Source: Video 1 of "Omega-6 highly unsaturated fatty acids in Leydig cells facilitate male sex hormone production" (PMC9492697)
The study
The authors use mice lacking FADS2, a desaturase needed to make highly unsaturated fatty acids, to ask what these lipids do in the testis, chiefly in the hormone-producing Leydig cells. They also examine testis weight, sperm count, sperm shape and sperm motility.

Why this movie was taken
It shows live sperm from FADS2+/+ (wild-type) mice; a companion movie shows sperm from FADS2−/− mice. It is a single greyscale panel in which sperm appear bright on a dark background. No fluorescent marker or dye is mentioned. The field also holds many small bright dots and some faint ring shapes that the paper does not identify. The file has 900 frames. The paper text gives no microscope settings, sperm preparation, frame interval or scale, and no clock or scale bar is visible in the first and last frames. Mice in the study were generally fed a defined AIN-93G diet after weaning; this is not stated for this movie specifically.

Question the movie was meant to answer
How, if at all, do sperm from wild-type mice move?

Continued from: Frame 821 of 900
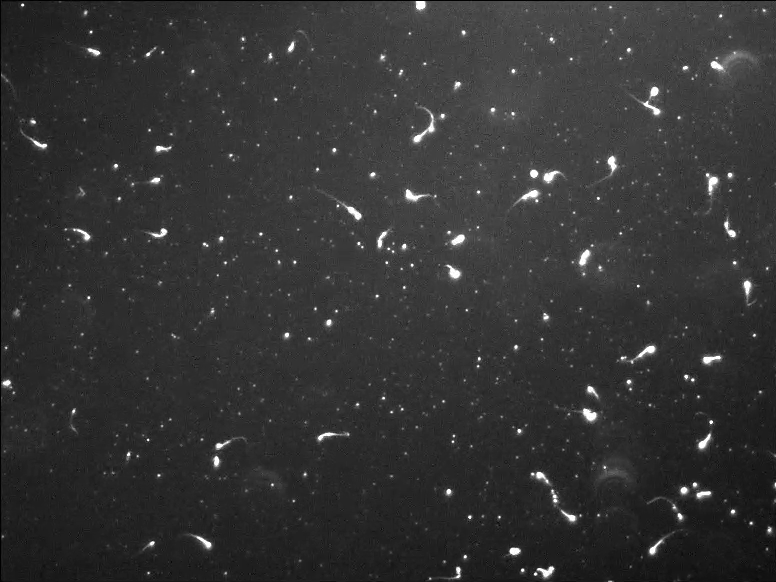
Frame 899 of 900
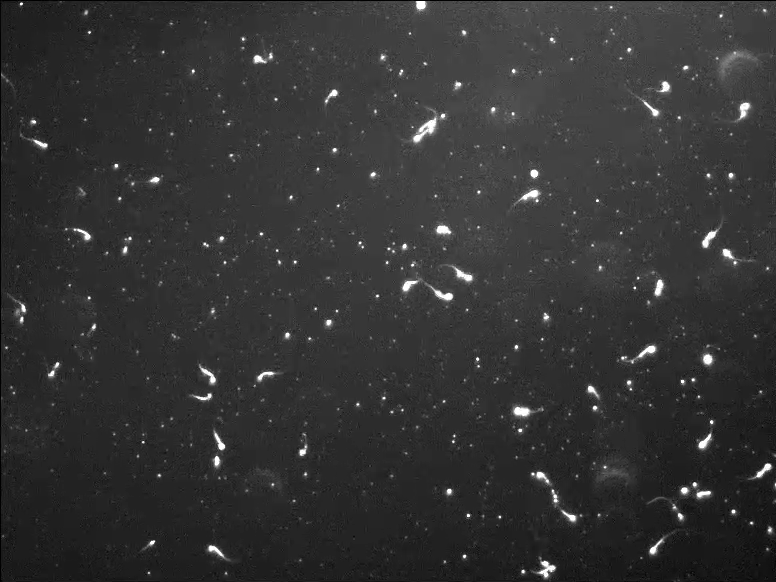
The wild-type flagella keep up thrust to the end, and steering bias now shapes several paths. A sperm left of the arched cell swings through nearly a full reversal before overlapping the V-shaped pair. The sperm that reached the lower resting sperm slips off and turns through more than a right angle, and the right-centre cell follows a similar arc. All three turn in the same rotational sense. Another swimmer curves the opposite way, though, passing the arched cell and then the hooking pair, so no common handedness is established. In other work, non-rolling mouse sperm circle one way or the other according to which cheek of the asymmetric head faces the glass (PMC4354980), which could give both senses here.

The hooking cell and its neighbour still reshape with little travel. At the V-shaped pair, the roused tail swings from one side to the other and back; it does so before any visitor arrives, so the movement is its own, and its body remains held.

Overall, these sperm show sustained, independent, head-first swimming alongside poorly progressive and resting cells, some of which are tethered rather than inactive. Comparing them with FADS2−/− sperm needs speeds and counts, and the movie itself does not test lipid function.

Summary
A mouse sperm swims when, as other work shows, ATP-powered dynein slides axonemal microtubules and produces bends that travel tailward. The molecules are not visible here, but their mechanical output is. By frame 115 many wild-type sperm were travelling head-first in independent directions past nearly stationary dots, so bulk flow was not the main cause. From frames 229 to 467, heads rocked as tails arced and straightened, yet the cells kept advancing. Most encounters were brief, with cells crossing or pulling apart (frames 323–415 and 683); a few cells tumbled together for longer before separating (frames 641–707). Several paths curved persistently to one side (frames 581, 821 and 899), probably through asymmetric beating without regular rolling, perhaps aided by the glass. Other cells beat without travelling: one in the lower left swept its tail around a fixed head throughout. Stillness was not always final. A coiled resting sperm in the upper right became active near frame 593, and one tail of the V-shaped pair, which had only swayed, began sweeping widely near frame 713 as a swimmer touched it. The arched sperm and some neighbours kept their places and postures throughout, probably inactive and attached. The mixed population persisted to frame 899: about 30–40 moving cells were in view at any time and mean tracked speed stayed within roughly a tenth of its average, so there was no collective slowing.

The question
Wild-type sperm move actively: many swim head-first, with trailing, bending flagella, along straight or curved paths. Others re-orient with little progress, some beat while tethered, and some rest. The movie answers this clearly in qualitative terms and partly in quantitative ones. Sustained travel is best seen in frames 115–367 and 641–899, rocking propulsion in 415–467, turning in 581 and 821–899, and activity without travel in 323–385 and 711–899. About four in ten bright objects, including resting cells and some of the larger dots, changed place over 20 frames; in the companion FADS2−/− movie almost none did, apart from slow drift. That contrast is striking, but it compares one field of each genotype. Without a frame interval or scale, speed and beat frequency cannot be given in physical units. Blurred or faint distal tails limit waveform analysis. The movies do not show whether any defect lies in the flagellum, its membrane lipids, sperm development or handling.

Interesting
1. Some swimmers carry a second bright body for many frames, yet not all are slow (frames 385, 467 and 641). In those measured it keeps a nearly constant distance behind the head while the tail bends, which favours a fixed feature, such as a retained cytoplasmic droplet or the end of the midpiece, over chance overlap. The feature is fairly certain, its identity is not. High-resolution phase imaging with membrane and mitochondrial dyes, paired with tracking, would test this.

2. Two held sperm became more active late in the movie (frames 593 and 713), one as a swimmer touched it and one without visible contact. Release of a tail stuck to the glass, or a spontaneous change in the axoneme, could explain either; my confidence in the events is high and in the causes low. Deliberate nudging of resting sperm, non-stick coatings and calcium imaging would separate these. Static counts of "immotile" sperm may include such cells.

3. Three late paths turn in the same rotational sense (frame 899), but tracked paths over the whole movie turn both ways in similar numbers (29 and 36 of 121 track segments, the rest nearly straight). A shared handedness is therefore not supported. In other work, head orientation sets the circling sense of non-rolling mouse sperm (PMC4354980); imaging head orientation and rolling at high speed would test that here.

